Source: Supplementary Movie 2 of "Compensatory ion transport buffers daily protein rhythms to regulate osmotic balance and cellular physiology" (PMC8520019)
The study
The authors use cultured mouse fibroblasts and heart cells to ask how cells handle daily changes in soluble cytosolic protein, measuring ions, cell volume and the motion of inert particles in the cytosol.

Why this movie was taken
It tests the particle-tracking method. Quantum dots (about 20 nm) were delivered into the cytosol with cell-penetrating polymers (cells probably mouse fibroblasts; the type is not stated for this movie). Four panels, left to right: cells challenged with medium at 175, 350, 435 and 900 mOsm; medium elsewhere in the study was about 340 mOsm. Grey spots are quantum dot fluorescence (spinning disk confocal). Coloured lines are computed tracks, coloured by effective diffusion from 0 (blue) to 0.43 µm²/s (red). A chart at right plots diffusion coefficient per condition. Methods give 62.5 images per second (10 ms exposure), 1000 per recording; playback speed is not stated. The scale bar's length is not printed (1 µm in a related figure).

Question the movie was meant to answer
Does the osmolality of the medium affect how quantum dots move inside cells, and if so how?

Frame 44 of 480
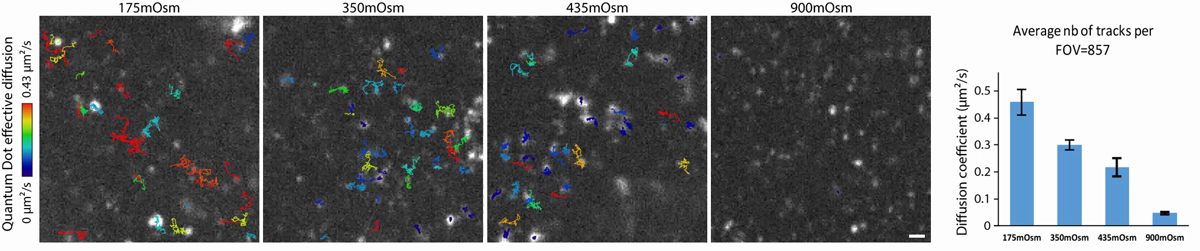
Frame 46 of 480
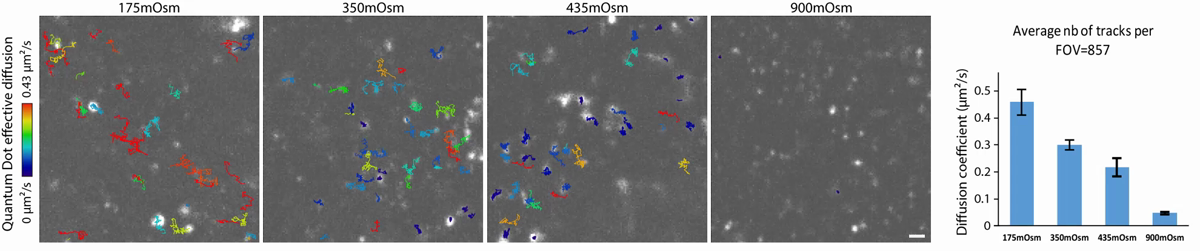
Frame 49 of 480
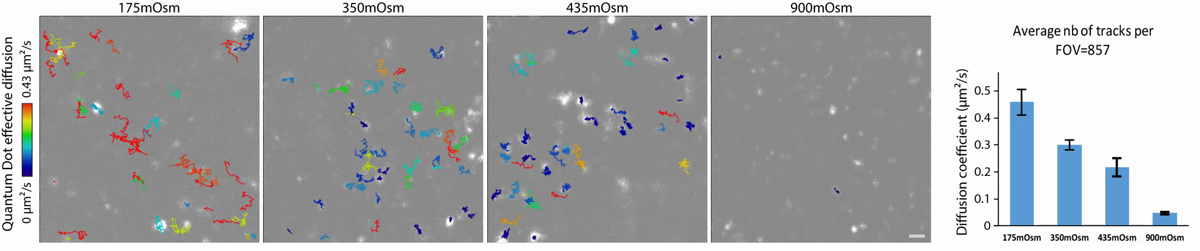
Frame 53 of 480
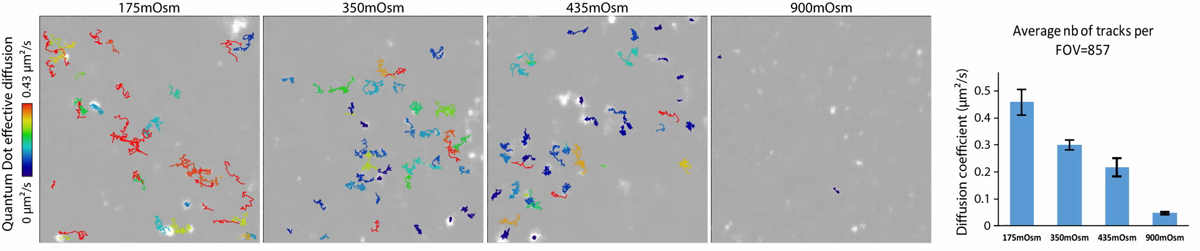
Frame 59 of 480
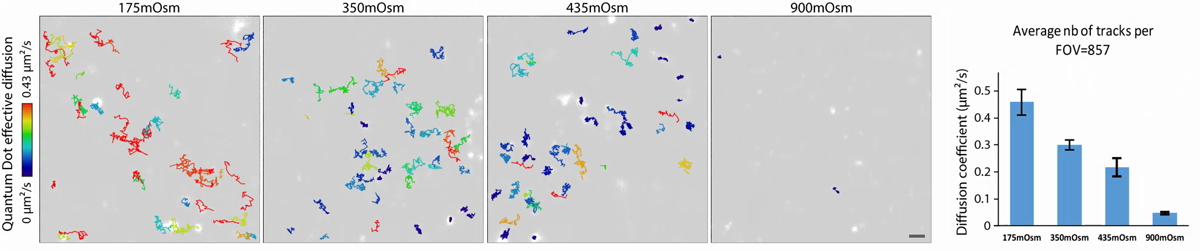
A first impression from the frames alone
Most dots at 900 mOsm look arrested rather than slowed, with a small mobile minority. Frames: about 95 dots are visible at 900 mOsm before the display fade, and about nine in ten sites are still occupied at frame 44. Only a handful are ever tracked. Most tracks are near-zero specks, while a few spread 1-1.3 µm. If every camera image is shown, free diffusion at the chart's 0.05 µm²/s would move dots about 0.4 µm by frame 44. Inference: the mean may describe neither population. The cytosol may have passed a jamming or gel-like threshold for 20 nm particles while some fluid regions remain. Dots stuck to glass or membrane, or held in endosomes, could look the same, so arrest of the cytosol itself is unproven.

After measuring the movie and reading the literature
Most dots stand still in 900 mOsm cells
In the one 900 mOsm field shown, 62 of 66 long-lived quantum-dot tracks barely moved for about a second, while the published diffusion rate comes only from tracks that passed a filter designed to discard still dots.

What cannot be told comes first. This movie cannot show that the cytosol itself jams at 900 mOsm: there is one field, no return to isotonic medium, no marker for endosomes, membrane or glass, and no cell followed before and after.

What can be seen is that the dots in that field are mostly still. Cells in concentrated medium lose water and their interior becomes crowded, and the movie is meant to show that 20 nm quantum dots then diffuse more slowly. The 900 mOsm field has as many dots as the others (73, against 54-70), but two track patches at frame 44 where the others have 21-31. Of 52 dots, 49 were still at their starting sites at the end of the visible period; elsewhere 36-59% of small samples (14-24 dots) were. Tracking without a mobility filter put 62 of 66 long tracks, and 82 of 95 when shorter ones were allowed, below 0.005 µm²/s. Synthetic dots moving at the printed 0.018 or the movie's 0.05 fell below that in 5 and 1 of 72 tracks. The result holds if frames are 16 rather than 32 ms apart. A filter like the authors' passes 1 of 66 real tracks but 64-66 of 72 synthetic ones. So the plotted mean does not describe the typical dot here.

Some measurements pull the other way. Thirteen of 95 tracks exceed the limit, dim dots spread slightly more than bright ones, and static dots also occur in Movie 1 without osmotic shock. Complete arrest is therefore too strong a word for every dot.

The empty track map has a stated cause. The Methods say the delivery leaves immobile and diffusive dots and that immobile ones are removed before averaging. What I did not find is how the discarded share changes with osmolality. The movie's chart is also about 2.5 times above the printed version, and its 857 tracks per field conflicts with 'always >1000'.

Shrinkage-induced arrest is plausible, because the still dots are no brighter than those at 350 mOsm, where many move. It is not shown. The nearest opened study found compressed yeast nearly stopping 40 nm particles, while such particles were reported fully mobile in hypertonic human cells, at what I estimate as a milder 600 mOsm.

The finding is a real caveat about a validation figure and a new case of a known kind. Unfiltered re-analysis of all five 900 mOsm fields, then a return to isotonic medium, would decide more.

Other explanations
1. Dots in endosomes, or stuck to membrane or glass, dominate this field (about 0.35). FOR: the paper says this delivery leaves both immobile and diffusive dots; static dots occur in every Movie 1 panel. AGAINST: 350 and 435 mOsm fields with similar dot counts have at least 29 and 31 track patches; 900 dots are no brighter, though contrast per panel is unknown. Not excluded.
2. Dead or fixed-like cells, or an unusual focal plane (about 0.1). No cell marker or time after challenge was found. AGAINST: the five plotted 900 mOsm fields cluster at about 0.01-0.02, but these are filtered values.
3. One slow population with D near the chart or printed mean: excluded for this field by the synthetic controls, even if frames were 16 ms apart; <0.02.
4. Very slow or small confined motion rather than arrest: not excluded. Dim dots spread slightly; blinking and noise exceed the simulation (CV 0.23 vs 0.11).
5. Repeated frames, drift or loss of fast dots by the tracker: tested and rejected as the main cause.

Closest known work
Nearest: PMC10027447 (opened): 40 nm genetically encoded particles in fission yeast; 1 and 1.5 M sorbitol cut median diffusivity 93% and 96% and greatly raised its variance. Same: severe shrinkage almost stops particles and leaves mixed mobility. Differs: yeast, 40 nm; a broad viscosity spread fitted their unshocked data better than two states. Left as new here: only that in one 900 mOsm mouse-fibroblast field 62 of 66 long tracks of 20 nm dots are still and would be discarded by the filter.

PMC5680342 (opened): HeLa, MDCK and NIH3T3 cells compressed with sucrose, 1 µm probes; glass-forming behaviour, smooth exponential rise in viscosity; cites loss of fluidity on compression.

PMC12262303 (opened): in hypertonic U2OS cells 40 nm particles were 'entirely mobile' while condensates were almost immobile. This speaks against general arrest. Its recipe implies roughly 600 mOsm (my estimate), milder than 900, and tracks with mean steps below 30 nm were excluded.

PMC10363123 (opened): GFP slows and becomes more anomalous in hyperosmotic N2a cells; no arrest.

PMC11245105 (opened): no relevant passage found. PMC5940692 (abstract): quantum dots occupy distinct states after delivery, supporting rival 1. PMC3835318 (abstract): osmotic shrinkage slows yeast signalling.

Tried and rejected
Counting static dots at 175-435 mOsm with the same tracker is biased, because coloured lines cover tracked dots; I used occupancy and correlation on never-coloured pixels instead. Correlation with the brightest spots kept is dominated by a few dots (Movie 1 48 h gives 0.96) and was not used. Simulated correlation ratios were also set aside: still dots gave only 0.49 with bright spots removed, below the real 0.89, because real background structure was subtracted from the simulation. Blinking was too ambiguous to prove single dots (9 of 62 fell below 1.5 sigma in at least one frame). The original paper on the delivery polymer was not found in the open archive.

